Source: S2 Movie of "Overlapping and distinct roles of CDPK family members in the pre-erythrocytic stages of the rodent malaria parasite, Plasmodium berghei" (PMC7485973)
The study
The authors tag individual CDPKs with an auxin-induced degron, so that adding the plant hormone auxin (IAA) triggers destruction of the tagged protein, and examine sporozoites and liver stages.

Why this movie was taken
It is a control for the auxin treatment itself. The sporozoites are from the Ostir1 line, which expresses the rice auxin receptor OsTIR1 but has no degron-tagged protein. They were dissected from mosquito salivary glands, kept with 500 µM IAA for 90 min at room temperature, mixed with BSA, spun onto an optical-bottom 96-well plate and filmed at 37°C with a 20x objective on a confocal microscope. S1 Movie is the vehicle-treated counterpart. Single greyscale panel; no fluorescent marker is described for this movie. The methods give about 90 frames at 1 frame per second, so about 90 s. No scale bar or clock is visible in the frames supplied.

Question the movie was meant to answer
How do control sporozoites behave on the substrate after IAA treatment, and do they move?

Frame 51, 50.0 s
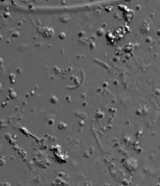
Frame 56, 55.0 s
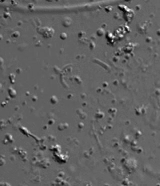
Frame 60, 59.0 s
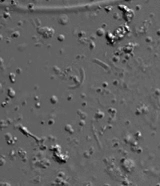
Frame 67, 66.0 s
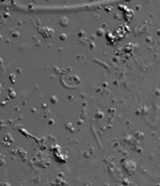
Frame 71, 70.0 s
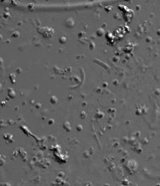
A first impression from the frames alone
A passive clump is rocked once per lap, then left in a new orientation by the circling sporozoite. Seen: the clump keeps one tilt through about fifteen laps. From 48 s it flattens when the body is over the top of the circle and tilts back as the body moves on. From 82-83 s it lies flat wherever the body is. Inference: repeated passes loosened one attachment, leaving a tethered object that reports force from the cell until it was moved or stuck again. Recovery each lap suggests an elastic tether, such as mucus, shed surface protein or a salivary strand, rather than free debris. It is unclear whether the force comes through direct contact, retrograde surface flow or fluid. Known: sporozoites move surface-bound beads rearward. Here the clump rocks and returns, which differs from steady capping.

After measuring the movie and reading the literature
Circling malaria parasite tugs and turns nearby debris
In one movie, a malaria sporozoite gliding in circles turned a small clump of debris beside its track on 9 of 12 close passes and on none of 13 wider ones; the clump mostly sprang back before the next pass, then stayed turned.

What could not be tested comes first. Three frames per lap cannot prove which way the parasite glides, so head and tail are inferred. No tether is visible, nothing was perturbed, and the account rests on one cell and one clump.

A sporozoite glides by binding its surroundings with surface proteins and moving them rearward. Debris beside its path can be caught, pulled and dropped, and that is the likeliest account here.

The observation holds, with corrections. For 47 frames, about 16 laps, the clump did not change (correlation with its own average at least 0.92), even with the parasite's image over it. In frames 48-82 it was turned on 8 of 11 passes over the top of the circle, and in 7 of those 8 it was nearly back (at least 0.86) with the body at the lower left (p=0.0004; no circular time shift out of 32 matches the contrast). Frame 83 was a ninth turn, and from 84 the clump lay flat at every phase. Drift was small and neighbouring granules held still. Three passes did little, a steeper pushed-in state sometimes came first, and frames 63-64 are copies of 61-62.

Why then? The lower part of the track stepped inward by about 1.8 pixels at the frame where the clump first moved. Close passes were followed by a turn in 9 of 12 cases, wider passes in 0 of 13. That favours contact over fluid flow. It does not show what came first: the wider and closer passes fall in different periods, smaller inward excursions at frames 1, 10 and 16 had no effect, and within the close passes distance does not predict the response (p=0.27). Loosening by repeated passes, the first reader's idea, or a strand drawing the cell in, is not excluded.

Return with the body far away points to an elastic anchor, of unknown material. The end of the body beside the flattened clump is the tail if gliding is counter-clockwise, as is usual.

The one other movie that can show debris, vehicle control S1, has debris carried at one end of a circling sporozoite in two main episodes. This is dragging, not rock-and-return, but it shows auxin is not needed to move debris. Three fluorescent movies cannot test it.

The paper counts circling cells only. The kind is known: a traction study states that mosquito debris or beads attached to sporozoites reveal rearward flow, and shows gel beads displaced mostly at middle and rear. What is left is a small single-cell example. The stated 1 Hz implies an implausible speed, so rates should not be taken from this file.

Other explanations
1. Repeated passes loosened one attachment (first reader), as the trigger: about 20%. For: onset after about 16 laps, poorer recovery later, final reset. Against: onset coincides with a 1.8 px inward track step, which loosening does not need. Not excluded; both may act.
2. A sticky strand from clump to cell drew the track inward: about 15%, overlaps with the main account. For: track step and first change coincide, and the track is wider (12.2 px) at 88-91, after the reset. Against: no strand resolved.
3. Fluid flow, no contact: about 5%. For: no visible tether. Against: 0 of 13 wide passes moved it; nearby granules stay put.
4. DIC overlap, drift or copied frames: under 2%. Against: same overlap in frames 1-47 gives at least 0.92; flat state persists at all phases after 84; copies removed.
5. Auxin effect on debris handling: under 5%. S1, without auxin, shows debris dragging (1 movie), though not the rocking.

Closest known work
Nearest, opened at passages: PMC12884444, traction force in P. berghei sporozoites (2025). Same: states that retrograde flow is seen when mosquito debris or beads attach to the parasite; gel beads are displaced (maximum 0.4 um), more by middle and rear than front, with largest traction at the rear. Differs: particles on the cell or embedded in gel. Left as new: one loose-ended clump beside the track, turned and returned over successive laps, then reset, with a coincident change of track.
PMC8557484 (opened at passages): TLP couples retrograde flow to force; nothing on moved debris. PMC5438254 (opened at passages): debris only as a control.
Cited by the first but not opened: Hegge 2012, Quadt 2016, Münter 2009; these could contain similar cases. PMC9839348 and PMC3406075: search listing only.

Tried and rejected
Moment-based tilt angle: unstable (DIC shading and body overlap flip the axis, twice even in frames 1-47), replaced by template correlation. The cycle at 61-64: copied frames. Left granule group: correlation falls to 0.33 in frames 1-47 because the body crosses it, unusable. Whole-circle fit: biased by the masked clump, replaced by edge tracking. Track radius as a graded predictor within narrow passes: p=0.27, rejected. Clear precedence of the track shift: withdrawn after a check. S1 radius of gyration fell 5.42 to 4.15 px, but includes the sporozoite and area fell too, so compaction is by eye only. The S1 centroid includes the sporozoite's high-contrast pixels and was undefined in some frames.

